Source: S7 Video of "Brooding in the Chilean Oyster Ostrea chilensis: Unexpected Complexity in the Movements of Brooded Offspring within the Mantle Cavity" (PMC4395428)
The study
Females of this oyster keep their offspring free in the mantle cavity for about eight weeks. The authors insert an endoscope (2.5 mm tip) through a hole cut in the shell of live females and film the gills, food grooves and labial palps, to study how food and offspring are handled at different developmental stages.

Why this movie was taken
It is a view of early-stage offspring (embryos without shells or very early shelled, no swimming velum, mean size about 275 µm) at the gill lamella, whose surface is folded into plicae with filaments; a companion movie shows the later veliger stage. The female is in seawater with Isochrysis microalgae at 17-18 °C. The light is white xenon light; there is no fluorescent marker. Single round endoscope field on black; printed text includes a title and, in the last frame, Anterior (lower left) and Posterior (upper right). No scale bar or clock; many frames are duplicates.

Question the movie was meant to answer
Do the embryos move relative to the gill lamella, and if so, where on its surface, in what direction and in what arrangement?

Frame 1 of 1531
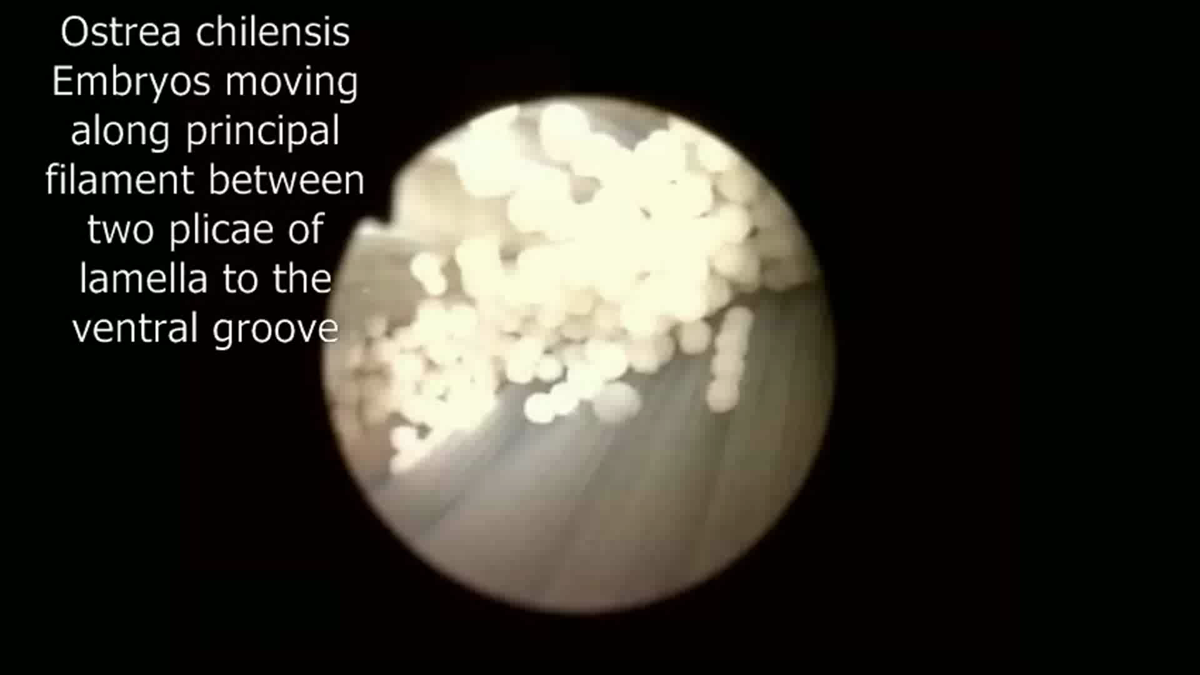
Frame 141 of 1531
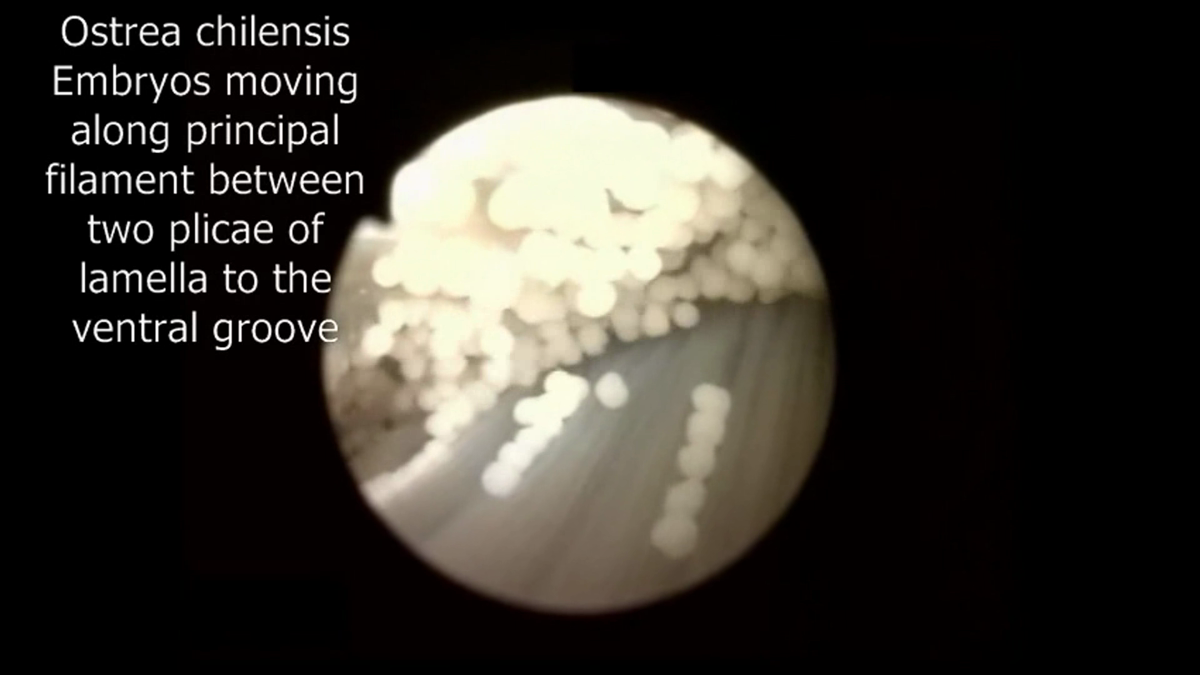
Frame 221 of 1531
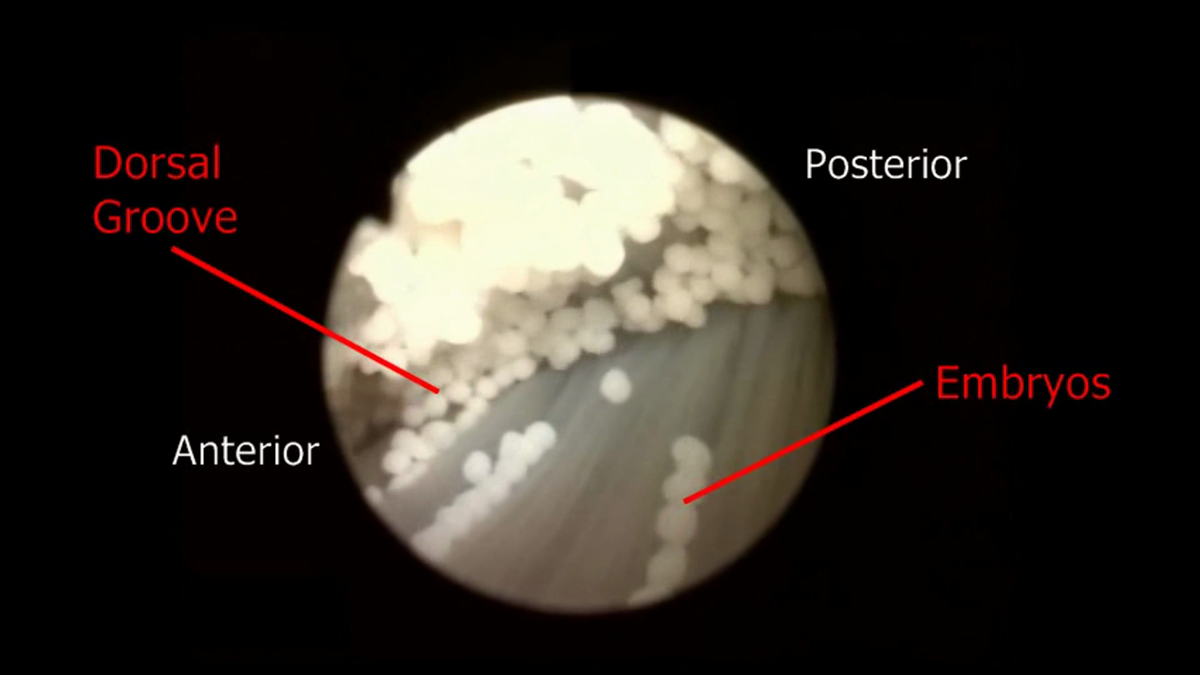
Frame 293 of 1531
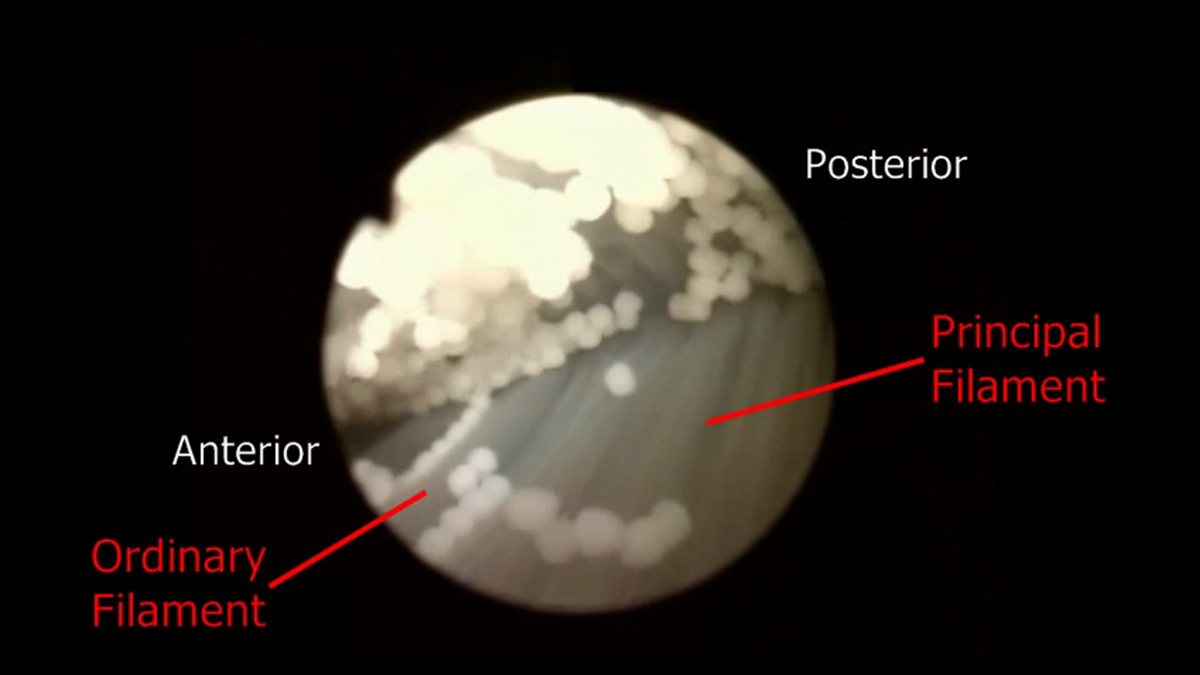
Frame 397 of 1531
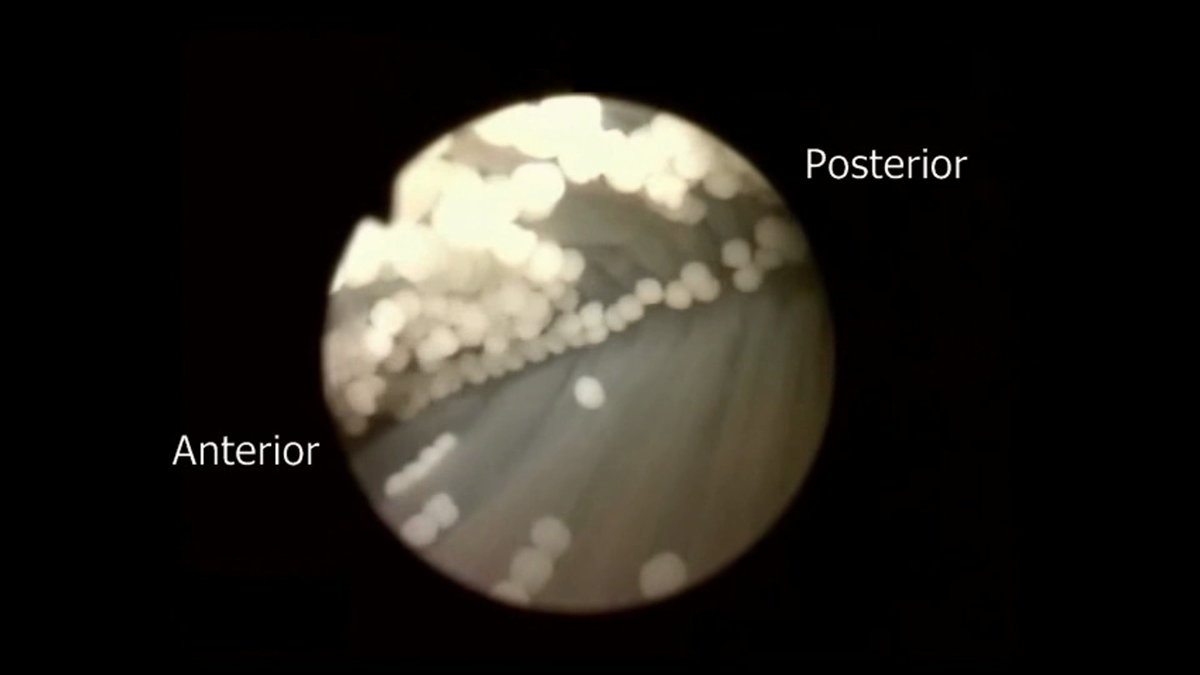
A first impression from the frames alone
Embryos move ventrally near both filament types, although principal filaments of some other oysters carry food dorsally. Seen: the posterior file moves ventrally at frames 1-221, and the narrow file beside the ordinary-filament label also moves ventrally at 293-509. The title assigns ventral travel to the principal filament. Established, from work on other oysters: particles in principal-filament troughs are often carried dorsally, while ordinary filaments carry mucus-bound material ventrally. Inference: either this species or the brooding state differs, or embryos are too wide to reach the trough floor and are driven by ordinary filaments on the flanking plical walls. The second option would let size alone route offspring differently from algae. Contact with particular cilia is not resolved here.

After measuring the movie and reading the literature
Oyster embryos ride ventrally along gill folds
In this one filmed brooding oyster, three rows of embryos slide along the folds of the mother's gill toward its free edge, and the paper already notes both that food on the principal filaments goes the other way and that the neighbouring ordinary filaments probably carry the embryos.

Untested first: no tool here shows which cilia touch an embryo, how they beat, how wide or deep a trough is, or where algae go in the same trough. The cause of the movement is therefore inferred.

A brooding Chilean oyster keeps loose embryos over its pleated gill. The first reader saw files moving toward the free (ventral) edge near both filament labels and asked why, since principal filaments of other oysters carry food dorsally.

The movement is real. In this one movie, 3 of 3 files followed go ventrally; trailing edges advance 146, 109 and 97 px without reversal. Gill shift was at most about 20 px early and 5 px later, and the drift test recovered a known shift. Five of 70 windows read the other way, four of them at low correlation and one where the image was saturated. Not every embryo complies: one lone embryo hardly moves, and the lower posterior file rearranges sideways at about 280-300.

The posterior file overlies a dark interplical groove; the other two peak 17 and 25 px from their nearest dark line. The groove map is from later frames and the gill may have shifted by up to 20 px, so this placement is provisional. If right, one driver, the ordinary filaments, would serve both positions. That is inference.

Other movies help partly. In S8 one of two veliger rows creeps ventrally and one is nearly still. In S5 small red particles move away from the dorsal groove in 54 of 58 moving blocks, with 30 more blocks at zero and 4 toward it. This does not support size alone sending offspring ventrally and fine food dorsally. It cannot exclude it, because particles may be mucus-bound and the blocks overlap.

The source paper already contains the finding. Citing this movie, its Discussion puts offspring close to the main filament between two plicae, probably mostly touching ordinary filaments of both, and warns that use of the principal filament could interrupt food moving to the dorsal groove. It measures and draws the ventral travel. It also reports that ventral-groove food in non-brooding oysters was collected on the frontal lamella. Eight searches found no nearer open paper.

Verdict: observation confirmed in 3 of 3 files; mechanism undecided, with the ordinary-filament reading plausible and already printed; size-only routing not supported. The open test is trough width against embryo diameter, with beads and algae filmed together in one trough.

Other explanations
1. Principal-filament cilia beat ventrally in this species or in brooding females: about 17%. For: movie title, posterior file over a groove. Against: no contact or beat seen; the authors assume principal filaments carry food dorsally.
2. Water current along the lamella: about 12%. For: the paper invokes strong flow for detachment and falling. Against: slow fold-aligned files beside an almost still embryo.
3. Mucus strings tow the files: about 10%, compatible with the best explanation. For: intact files. Against: no strand resolved; one file breaks up at about 280-300.
4. Gill or endoscope drift: under 1% as main cause; at most about 20 px against 97-146 px of travel.

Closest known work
PMC4395428, the source paper, is the only paper opened: same movement, same puzzle, same preferred explanation. What is left as new is only a provisional overlay of files on groove and ridge. Eight searches gave no nearer open paper; PMC8790370 surfaced and was not opened. Oyster work on dorsal principal-filament tracts is recalled, not checked.

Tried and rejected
First kymograph paths missed the files through wrong coordinates and were redone. Checks failed on missing frame numbers. Automatic crossings at 1195 and 1216, and the line-2 widths at 196 and 220, span other objects and are not used. The contour overlay in a check was contaminated by brightness change. Ciliary contact cannot be read. Scale from embryo diameter rejected because apparent size changes with depth. Claim of equal speeds on groove and ridge dropped, since projection differs among files.

